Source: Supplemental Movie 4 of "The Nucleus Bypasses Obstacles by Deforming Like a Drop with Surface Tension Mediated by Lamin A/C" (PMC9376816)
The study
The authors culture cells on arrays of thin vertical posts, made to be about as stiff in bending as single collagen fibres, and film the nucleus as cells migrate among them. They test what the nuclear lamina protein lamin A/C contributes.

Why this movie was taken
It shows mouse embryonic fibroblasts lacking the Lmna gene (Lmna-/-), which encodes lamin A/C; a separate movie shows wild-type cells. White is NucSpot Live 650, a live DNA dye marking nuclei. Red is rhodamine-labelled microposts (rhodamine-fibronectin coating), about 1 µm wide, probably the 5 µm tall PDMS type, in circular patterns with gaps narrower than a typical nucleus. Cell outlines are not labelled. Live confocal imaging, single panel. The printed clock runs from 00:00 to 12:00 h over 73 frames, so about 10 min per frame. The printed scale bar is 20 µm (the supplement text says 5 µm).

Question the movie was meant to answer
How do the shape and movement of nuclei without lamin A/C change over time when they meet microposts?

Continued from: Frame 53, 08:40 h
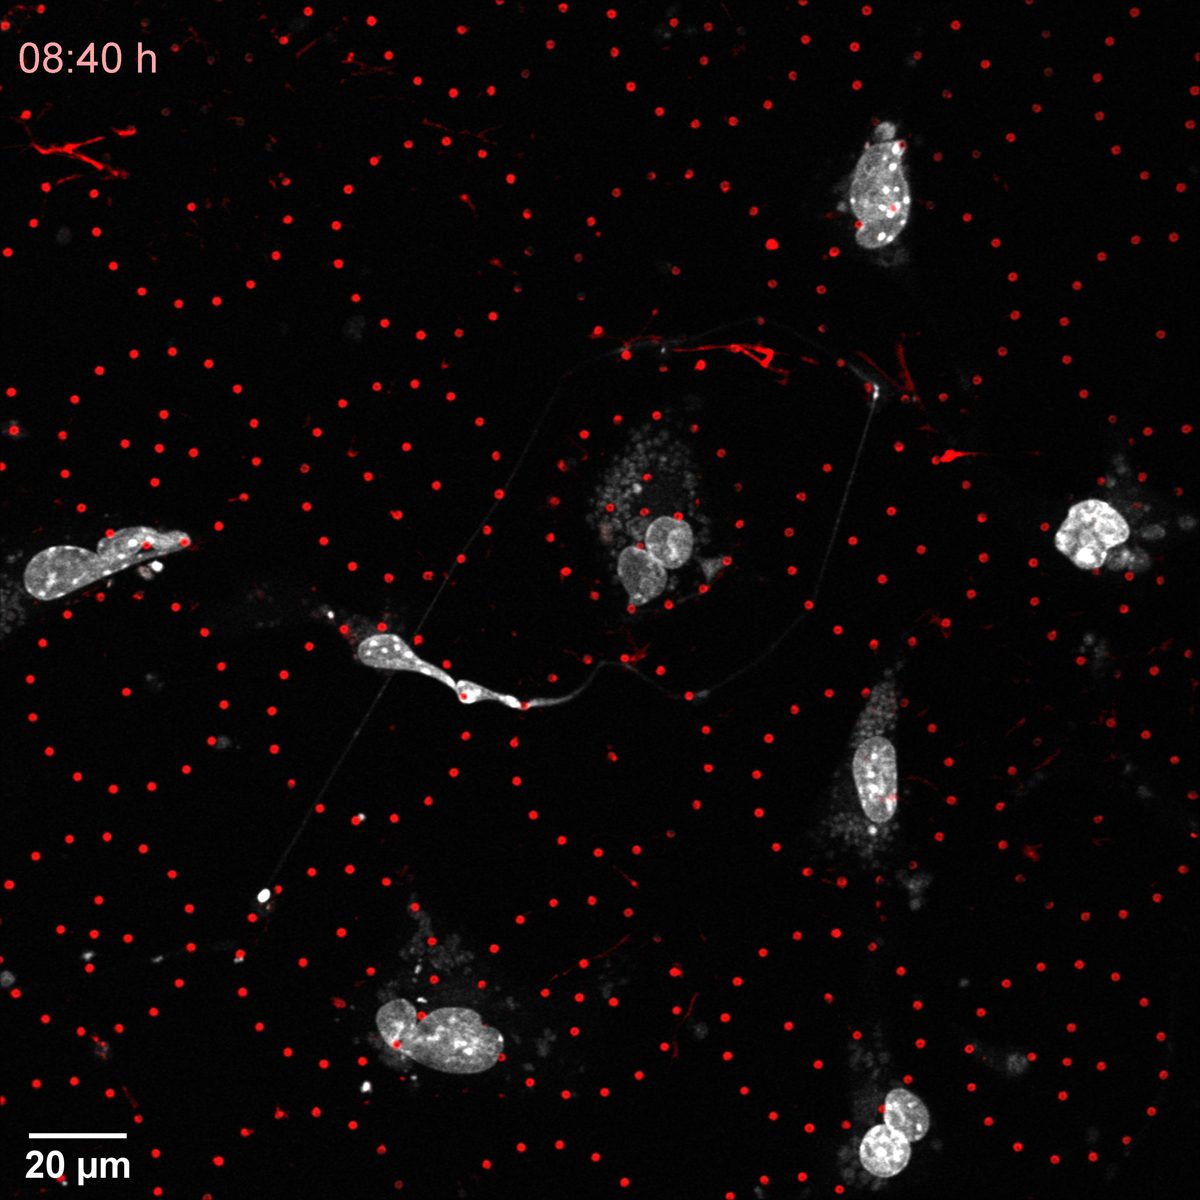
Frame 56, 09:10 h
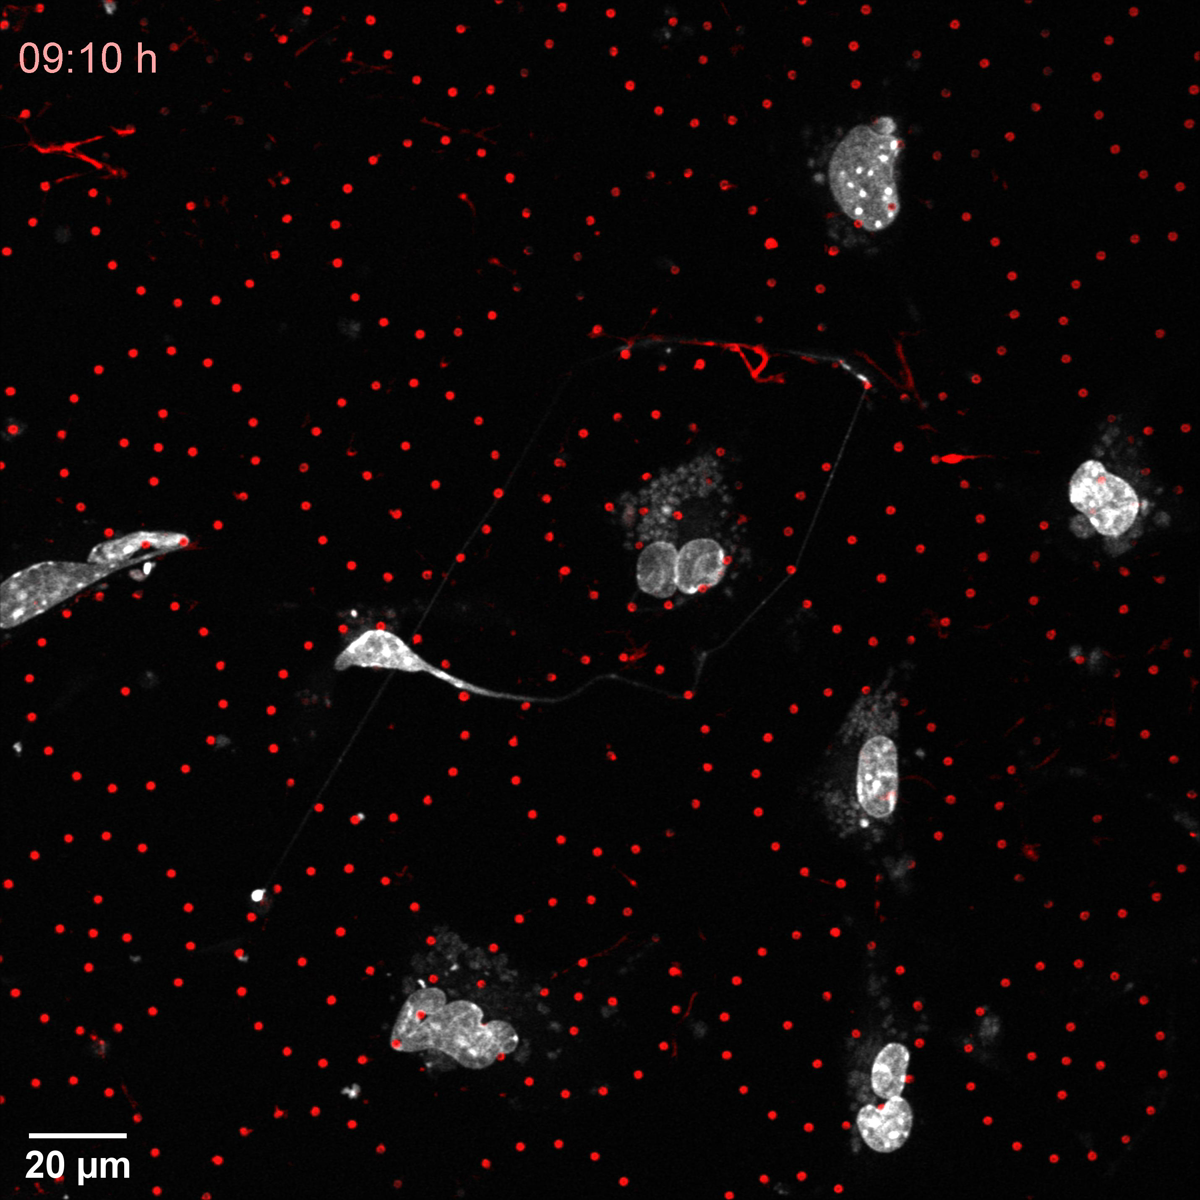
The central fibroblast continues to slacken its pull, and both nuclear lobes settle back against the posts that had held them. One lobe covers the detached-looking DNA-positive patch by 08:50, and no separate patch remains at 09:10. The patch therefore probably stayed connected and was reabsorbed, making the break considered earlier less likely.

The thread-bearing nucleus gains only about 5 µm at its front, but its trailing beads merge and smooth into a tapered neck, so chromatin probably flows past the posts into the body. Its thread still takes up tension: the old arc drops from its outer post by 09:00, lying straight along the fibronectin strands, and the later bend jumps inward to another post by 09:10. It slips without visibly breaking, and the knot stays nearly still.

The left nucleus stretches away from its held tip, thinning between lobes. The lower nuclei gain deeper notches as they shift, while the upper nucleus settles into a kidney shape along its posts.

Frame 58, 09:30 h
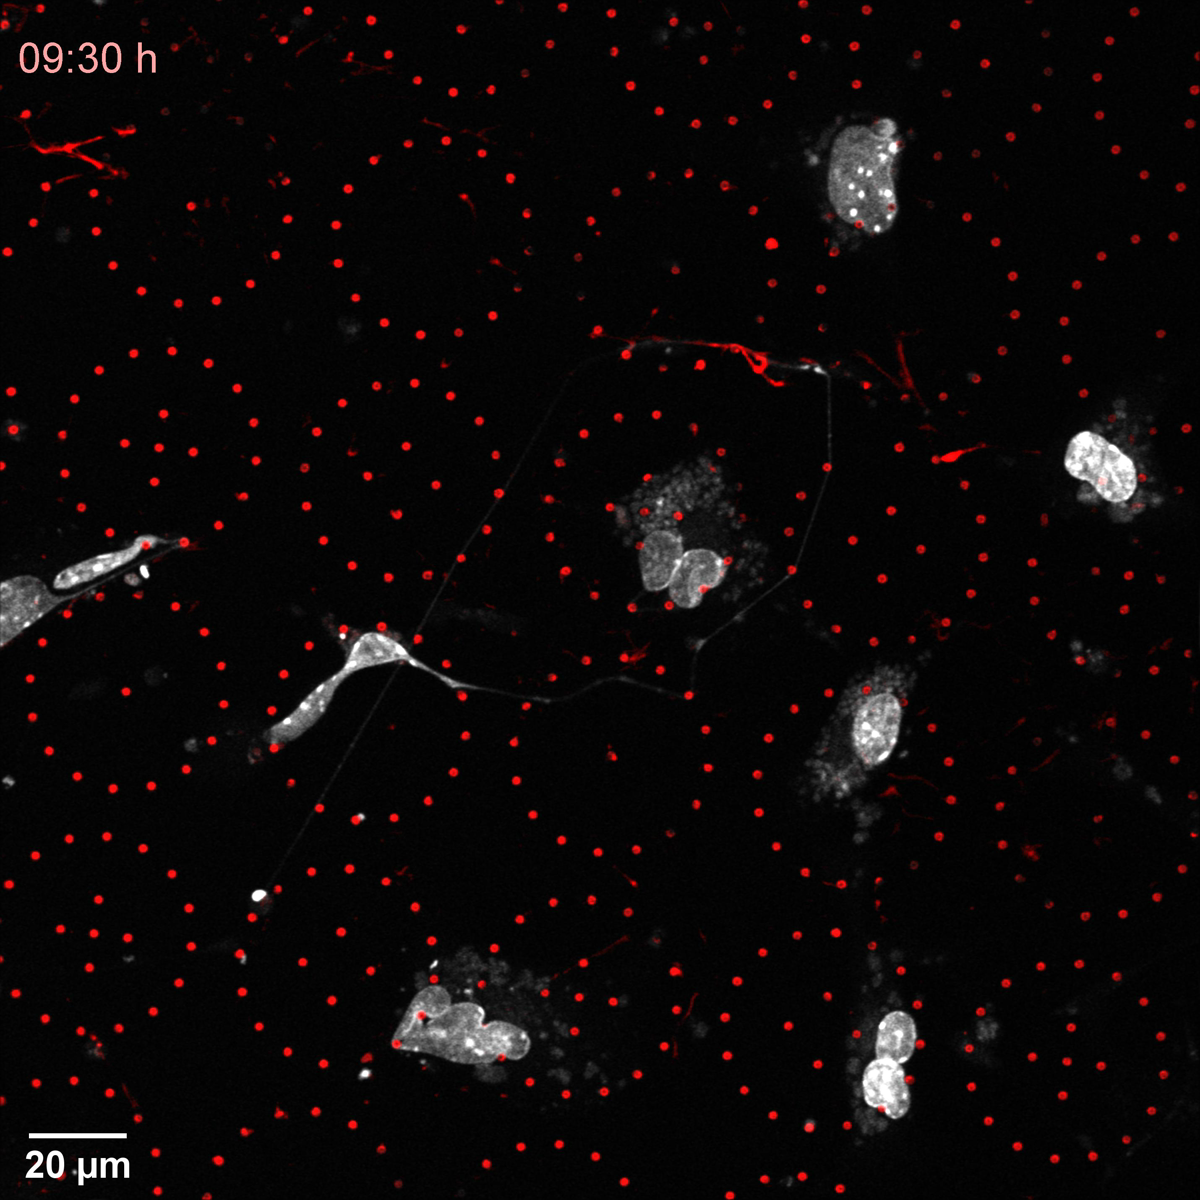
The thread-bearing fibroblast is hauling its nucleus forward in two steps. The front advances about 22 µm in a new direction, while the rear half stays braced against posts. A dim bulb on a narrow neck emerges first, at 09:20. By 09:30 it has become a long arm with chromocentres spaced along it, and the trailing neck has thinned. Chromatin therefore seems to stream forward after the envelope has been pulled ahead, probably by traction on the nuclear front.

Tension in the thread keeps taking in slack. Its upper corner slips off another post and slides about 8 µm inward, and the nearby fibronectin strand shifts with it, so the two are probably linked by adhesions. The thread does not break and the knot holds.

The left nucleus draws both limbs back from the post bearing its thin fold, one becoming a separate-looking rod; a connection remains visible. The lower-right double body, either one two-lobed nucleus or two touching nuclei, slides about 7 µm past a post and its rear part loses that notch, while the crease between the two parts stays. The smooth oval nucleus moves about 10 µm and rounds up. The central lobes only swivel, one indented by a post.

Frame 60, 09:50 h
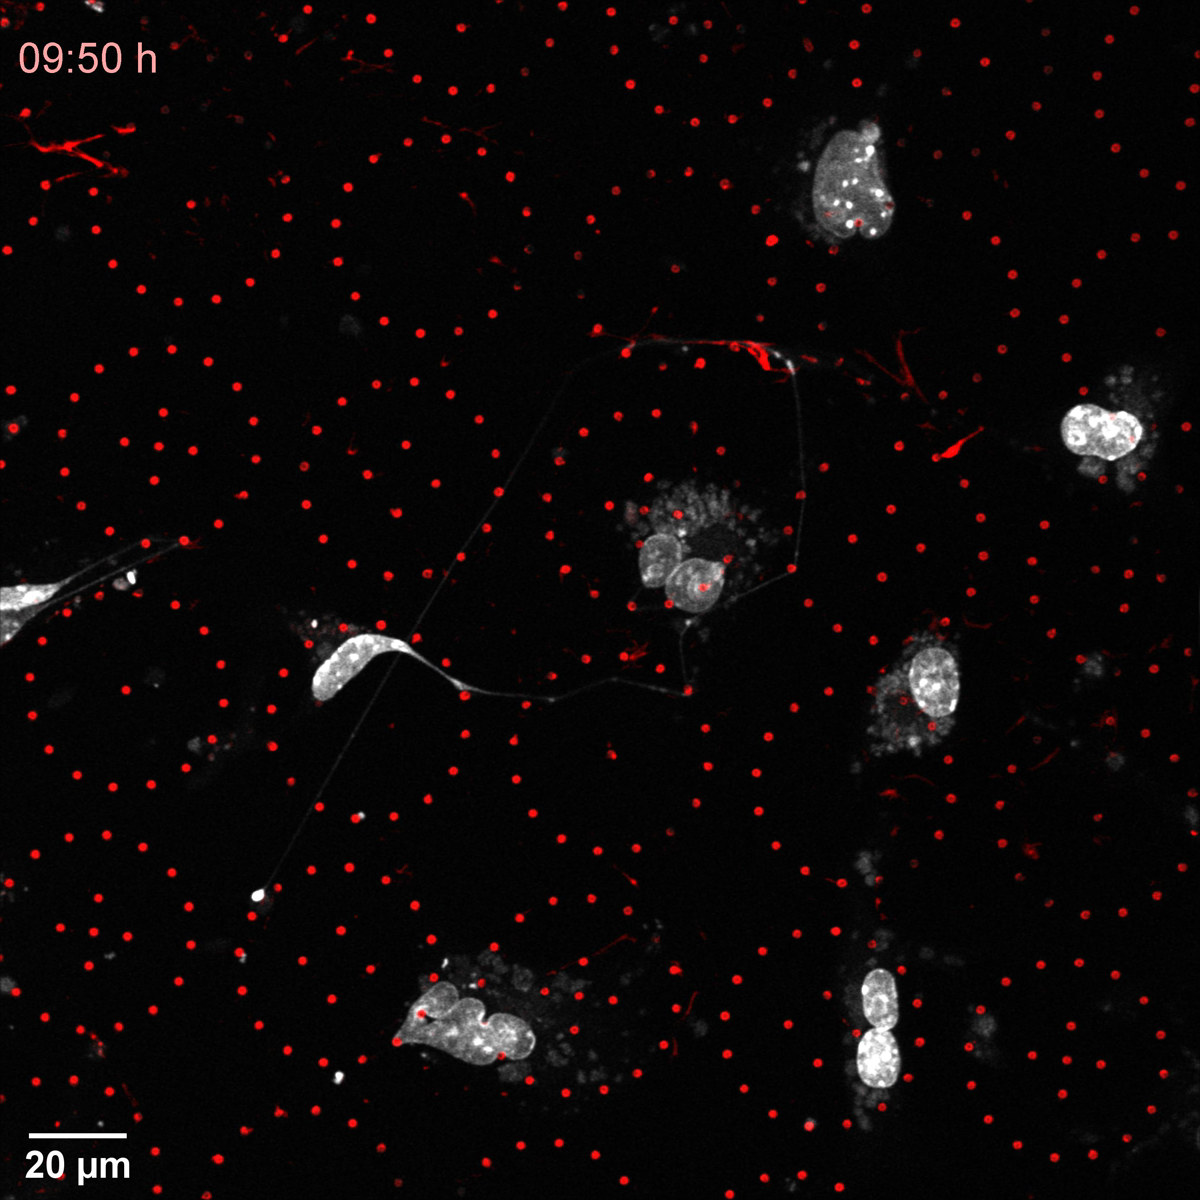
The thread-bearing fibroblast loses the new direction it had just taken, and its nucleus shortens into one body. Its front arm recoils about 10 µm by 09:40 and slightly more by 09:50, while the swollen rear half drains forward and becomes a thin neck. Traction at the front has probably dropped, letting the stretched arm relax and the chromatin pool there. The thread still shortens its route: its upper corner slides about 8 µm inward, then it slips off a post below. Its kink moves about 4 µm toward the central cell, making a pull by that neighbour more likely than a tail adhesion alone.

One central lobe now surrounds the post that had only notched it, so this soft nucleus probably drapes around the obstacle. The left nucleus's rod withdraws about 20 µm by 09:40, leaving faint strands at its post. The smooth oval nucleus moves about 15 µm intact. The two lower-right bodies line up between two posts and touch only narrowly, each with its own outline and brightness, which favours a touching pair over one nucleus squeezed at a waist.

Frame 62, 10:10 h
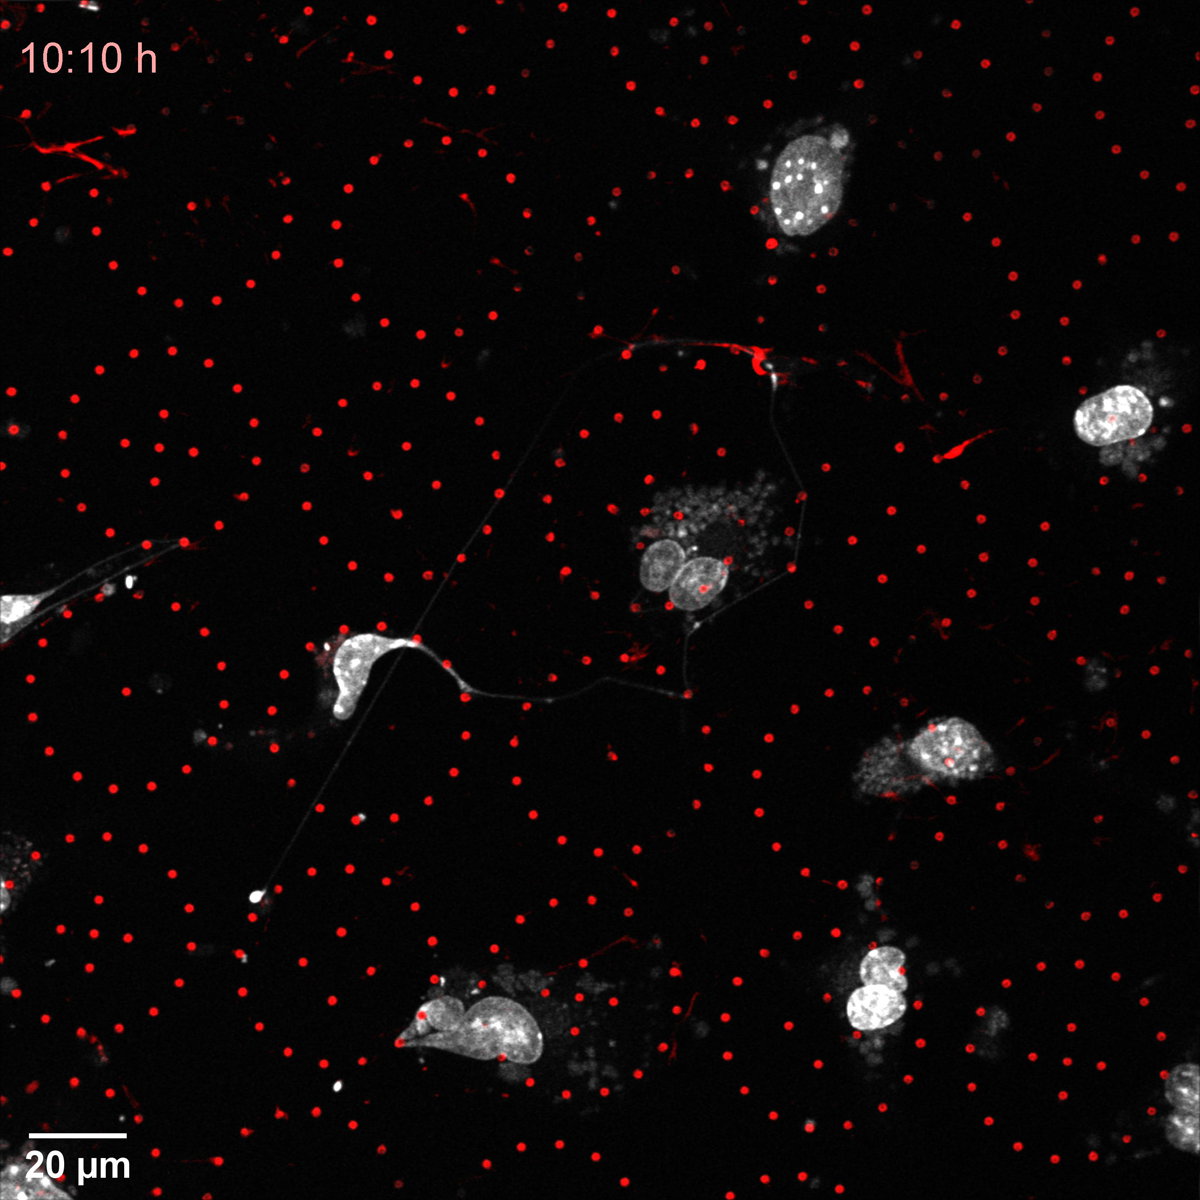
Several Lmna-/- nuclei recover smoother shapes as they clear posts, supporting residual elasticity. The upper nucleus is drawn to a point at a post at 10:00, then frees itself and is oval by 10:10, about 10 µm away. The right nucleus, now near the edge, loses its waist, and the bottom nucleus merges two lobes though its rear tip stays held. The lower-right pair shifts past its posts, its rear body catching up and pressing against the front one.

The formerly smooth oval nucleus blurs at 10:00 as granular cytoplasm gathers around it, then reappears about 15 µm from its earlier position, overlying posts. The cell probably contracted and briefly lifted the nucleus out of focus; rupture is not shown.

The thread-bearing nucleus keeps shortening, pooling toward its rear bend and leaving a small hooked front, so forward traction remains weak. Its thread's upper corner slides about 4 µm inward as nearby fibronectin bunches up, again suggesting they are coupled. The central lobes barely move while granular cytoplasm spreads away from them, perhaps before another redirected pull.

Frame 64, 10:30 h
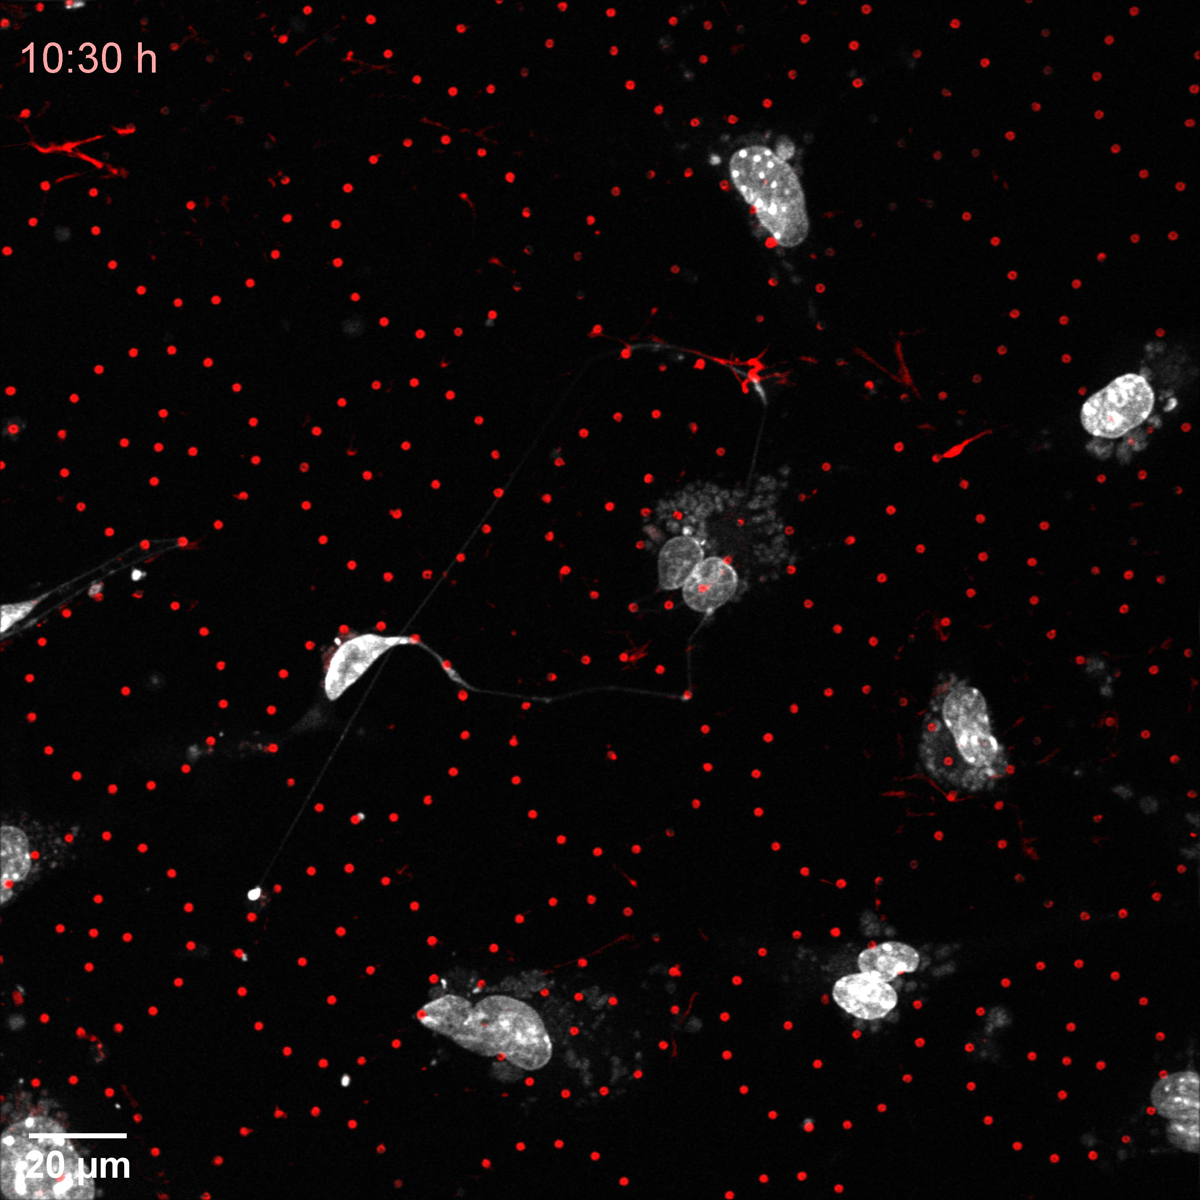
The thread behind the stalled nucleus still takes up slack, which fits stored elastic tension because the nucleus is not advancing. Between the upper corner and the bend beyond the central cell, it slips off the lower post by 10:20 and the upper one by 10:30. It now appears to run straight into the central cell's granular cytoplasm and emerge beside a lobe, a route roughly 15 µm shorter. The hidden stretch leaves it unclear whether the thread lies over, under or attached to that cell. The corner and its fibronectin again shift inward together.

The thread-bearing nucleus absorbs its front hook by 10:20 and tapers forward by 10:30, while faint dye ahead becomes more continuous, probably marking a growing protrusion before another pull.

The bottom nucleus's rear tip releases by 10:20 and fills out, but a nearer post catches it. The upper nucleus is drawn out again, tapering to a post. The formerly smooth oval nucleus narrows and becomes waisted as its granular cytoplasm redistributes, so its escape from indentation was temporary.

